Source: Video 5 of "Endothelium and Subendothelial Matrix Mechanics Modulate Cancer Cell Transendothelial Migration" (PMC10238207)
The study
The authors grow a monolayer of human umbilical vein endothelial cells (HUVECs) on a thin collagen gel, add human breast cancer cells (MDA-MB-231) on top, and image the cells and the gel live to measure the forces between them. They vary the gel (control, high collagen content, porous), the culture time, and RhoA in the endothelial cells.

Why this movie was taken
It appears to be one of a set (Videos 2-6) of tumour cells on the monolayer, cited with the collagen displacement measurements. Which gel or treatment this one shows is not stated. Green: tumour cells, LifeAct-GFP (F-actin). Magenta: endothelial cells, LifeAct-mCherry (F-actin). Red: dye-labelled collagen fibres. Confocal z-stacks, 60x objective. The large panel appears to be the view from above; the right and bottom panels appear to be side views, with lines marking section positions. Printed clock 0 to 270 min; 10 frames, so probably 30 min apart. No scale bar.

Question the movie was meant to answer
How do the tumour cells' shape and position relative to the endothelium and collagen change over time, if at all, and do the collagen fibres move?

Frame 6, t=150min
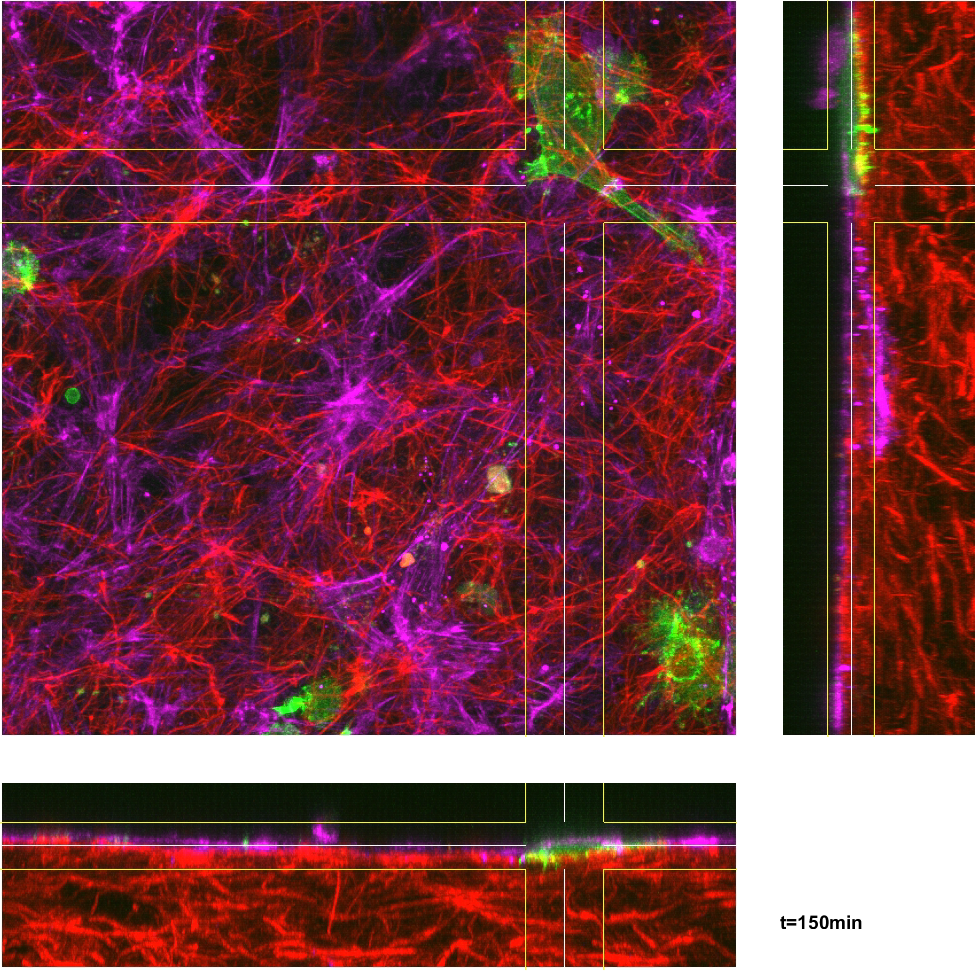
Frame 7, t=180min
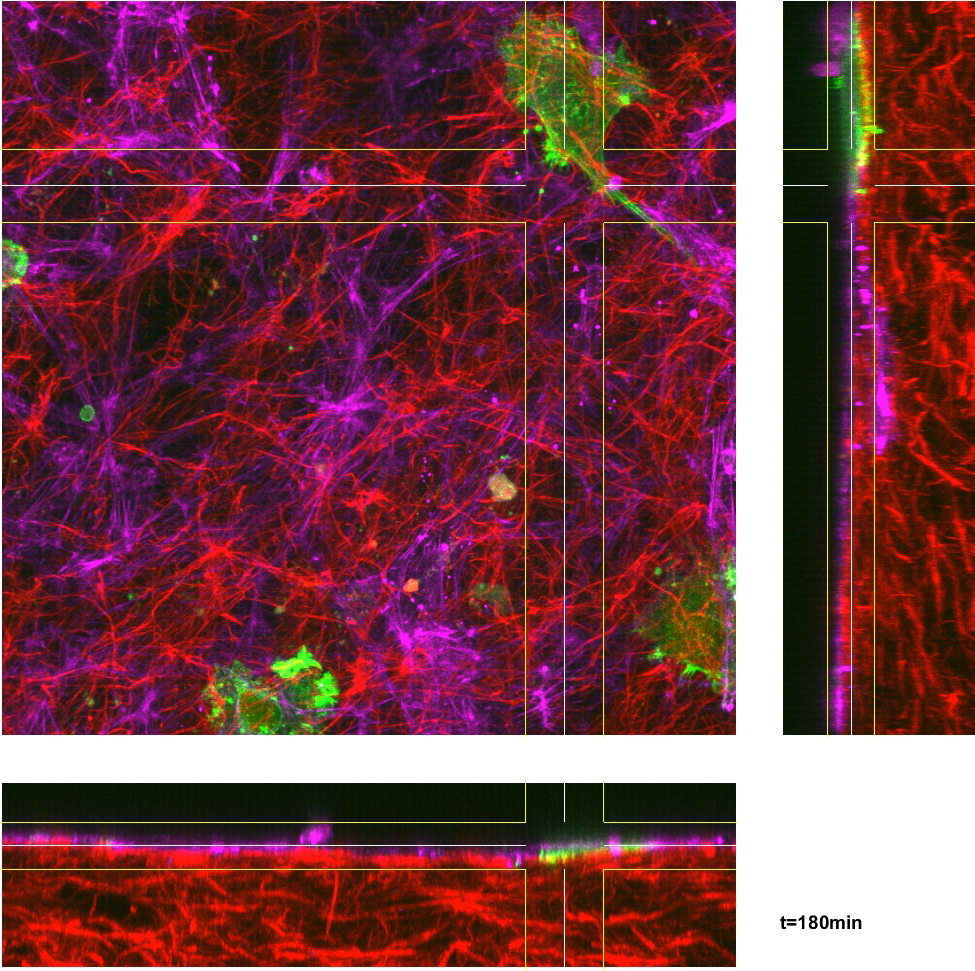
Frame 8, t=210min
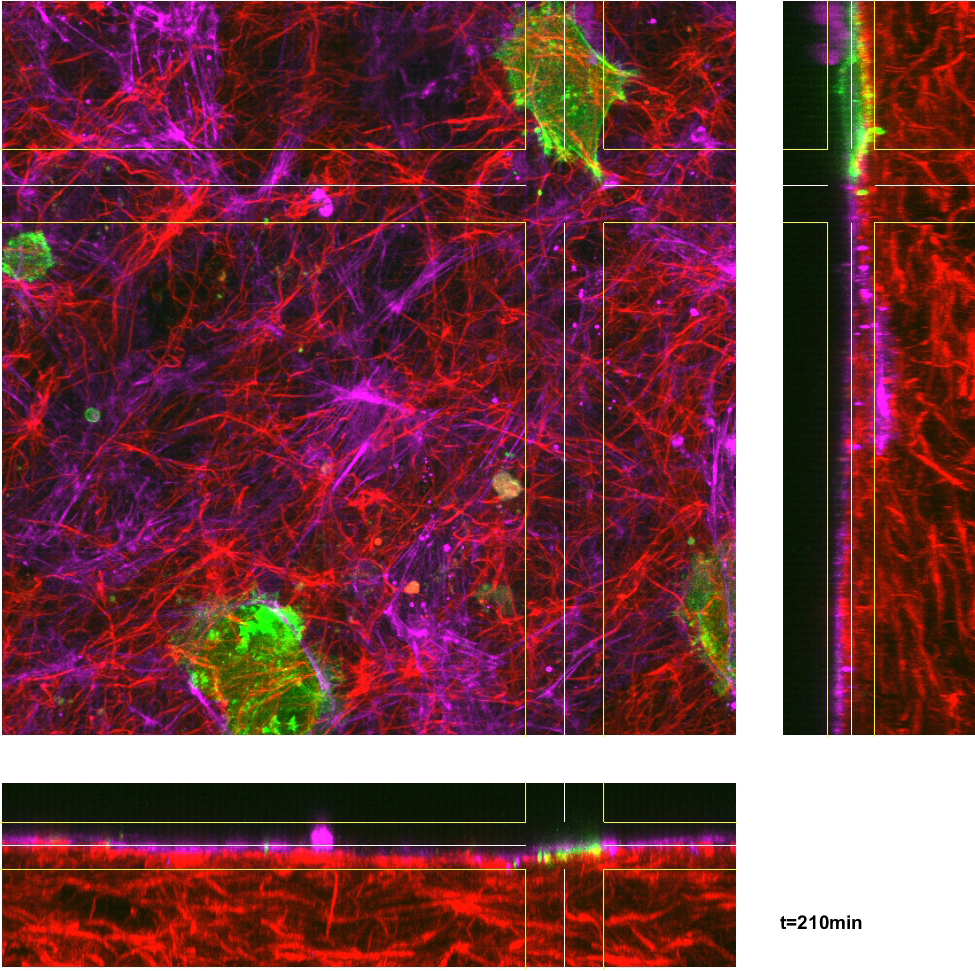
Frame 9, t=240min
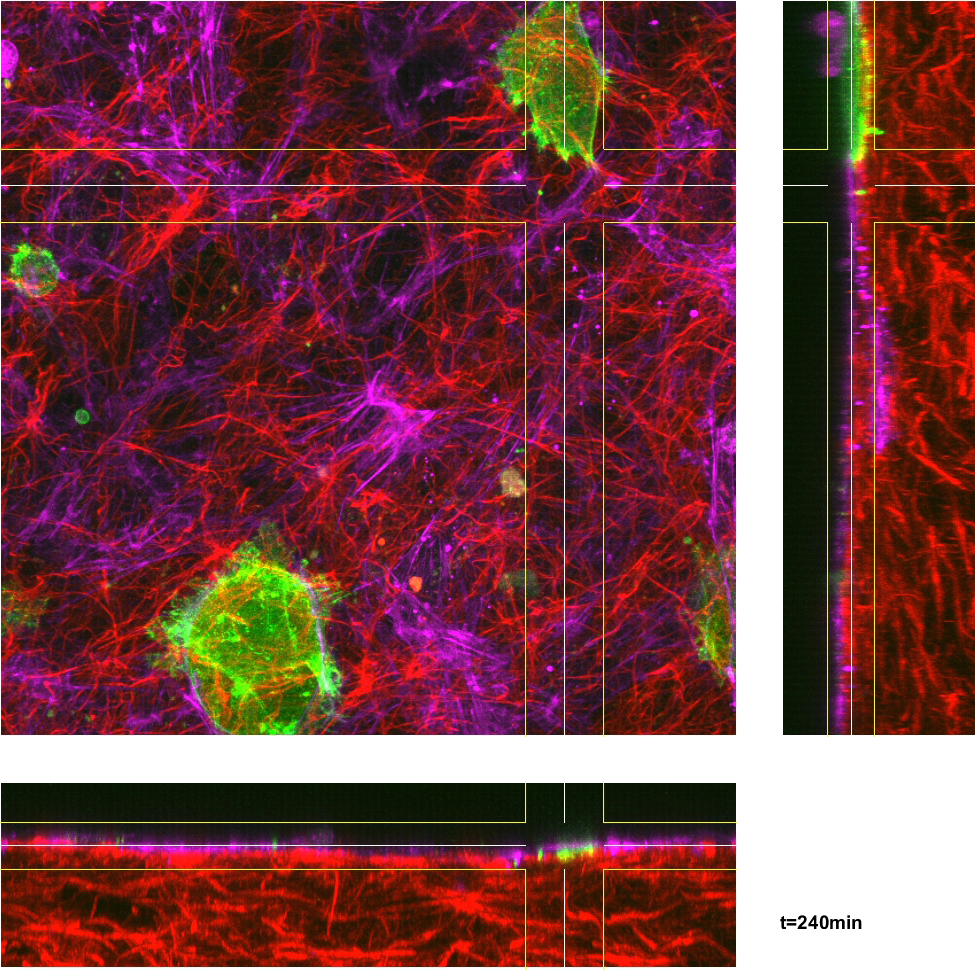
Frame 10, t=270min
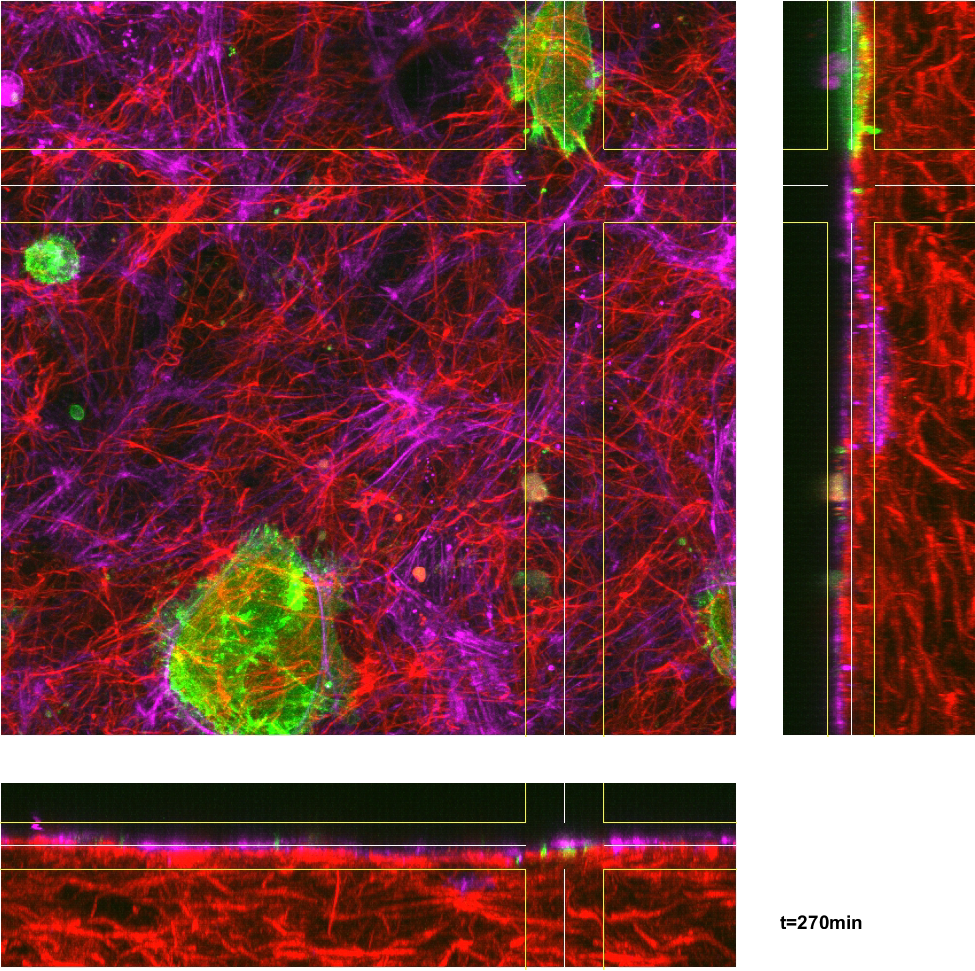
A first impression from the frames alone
One endothelial opening keeps enlarging around grouped tumour cells, while a single cell's opening stays narrow and reseals. Seen: a hole in HUVEC actin about half a round cell wide at 180 min grows to about 1.7 round-cell diameters by 210 min and enlarges to 270 min. It has curved HUVEC actin cables on its rim, tumour F-actin fills it, and tumour F-actin reaches past the cables. In the same sheet, the first cell's slit at 60-90 min is closed by 120 min. Known: endothelial gaps can open under actomyosin tension and can be filled by tumour cells. Inference: more than one cell in a gap, or higher local tension, may push the sheet past a limit beyond which it dewets and cannot reseal. The rim cable could be dragging the sheet open, or it could be a purse-string that fails to close because tumour F-actin occupies the space.

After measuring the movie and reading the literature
Tumour cells widen holes in vessel lining
In one film a hole in the vessel-cell sheet widens around at least two spreading tumour cells, but the widening slows, 2 of 5 apparently single cells also keep enlarging holes, and this cell pair was already known to do it.

What causes the hole to widen could not be tested: there is no rim cutting, no myosin or junction label, and only half-hour frames. What is seen is one hole in one film. At least two tumour cells lie at the lower edge, and after 150 minutes an opening in endothelial actin widens around them: 904, 10,714, 16,360 and 18,993 pixels at 180 to 270 minutes, or about 0.6 to 2.3 round-cell diameters. Tumour actin fills it, cables line the rim, and tumour actin passes beyond them. The picture edge cuts it, so these are minimum sizes.

The dewetting reading is not supported. Half-hourly gains fall from 9,810 to 5,646 to 2,633 pixels. The hole is 0.56-0.57 of tumour area in the last three frames, which suits spreading cells displacing the endothelial edge, but both areas are cropped together and overlap, so this is weak.

The single-versus-group contrast is mixed. Of five apparently single cells, two keep an enlarging hole (Video 4, 332 to 2,545 pixels; Video 3, 343 to 1,588), two have a hole that closes (this film's first cell, and one in Video 4), and one in Video 2 shows no clear hole. The first cell's slit does close by 120 minutes, as the reader said; other small openings appear elsewhere over that cell, up to 1,026 pixels at 270 minutes. Against my reading, holes at groups are larger relative to a round cell: about 5.7 round-cell areas here and 4.8 in Video 3, against 2.4 and 0.6 for the two persistent single-cell holes. Added footprints could explain this, but a group effect is not excluded. A group hole in Video 3 shrinks in view, but cropping and a section line make that weak.

Holes also form without tumour cells: two in Video 6 open and close beside a rounding endothelial cell, and a dark tumour-free area near the later site in this film is present at 90 minutes and gone at 120. A weak spot may have helped.

The paper shows single-cell gap closure in Fig S15, and Fig S17, porous gel, appears to show this film's first cell. The lower hole was not found in what I read; Figs 1-2 and S18-S20 were not opened. PMC4183660 already reports MDA-MB-231 cells displacing HUVECs and a small junction gap becoming a large hole. What is left is whether sharing a gap adds anything beyond footprint, and one cropped hole cannot say.

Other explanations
(1) Dewetting past a size limit when cells share a gap, about 7%. For: rounded rim with cables, and larger group holes. Against: slowing growth; 2 of 5 single cells keep enlarging holes (Video 4: 332 to 2,545 px, 60-285 min; Video 3: 343 to 1,588 px, 120-330 min). (2) Purse-string blocked by tumour bodies, about 10%. Fits the cable and persistence; rim contraction was not measured. (3) Weak spot or endothelial cell rounding that tumour cells exploit, about 8%. For: the tumour-free dark area at 90 min, and in Video 6 tumour-free gaps of 2,221 and 1,960 px at 45 min, gone by about 90 min, beside a HUVEC that rounds up (division is inferred). (4) Channel or display artefact, about 2%. (5) An existing free edge just outside the frame, about 5%; not testable, as the hole is cut by the picture edge.

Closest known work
Nearest, opened by passages: PMC4183660. Same cell pair, MDA-MB-231 on HUVEC: tumour cells displace ECs, create voids and spread on the matrix, a small VE-cadherin gap becomes a large hole, and about 25% of ECs detach. Differs: fibronectin-coated glass or polyacrylamide, no grouped-versus-single comparison in the passages read. Left as new: only a possible effect of sharing a gap, on porous collagen, from one hole. PMC4266671 (opened by passages): uveal melanoma cells intercalate into an endothelial monolayer; other cells. PMC3142797 and PMC4770771 (abstracts only): breast cancer spheroids make circular defects in lymph-endothelial sheets. PMC12110144 (abstract only): spheroids clear mesothelium. PMC10238207 (source, opened): single-cell gap opening and closing.

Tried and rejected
Masking by bright green: not supported, blue fibres show over the first tumour cell. Threshold choice: areas agree at 15 and 20. Runaway growth: increments fall, though the crop could contribute. Strict rule that singles reseal and groups do not: 2 of 5 singles fail it, 2 of 5 fit it. Not usable: side views, whose lines miss the hole. Cautions: the Video 3 group-hole fall from 6,553 to 2,318 px is weak evidence, since the hole moves toward the picture edge and a section line divides it; its neighbour grows from 5,110 to 12,234 px and is also cropped. The Video 4 hole lies at the crosshair. Cells called single could have neighbours hidden. Movies used separate thresholds and scales.

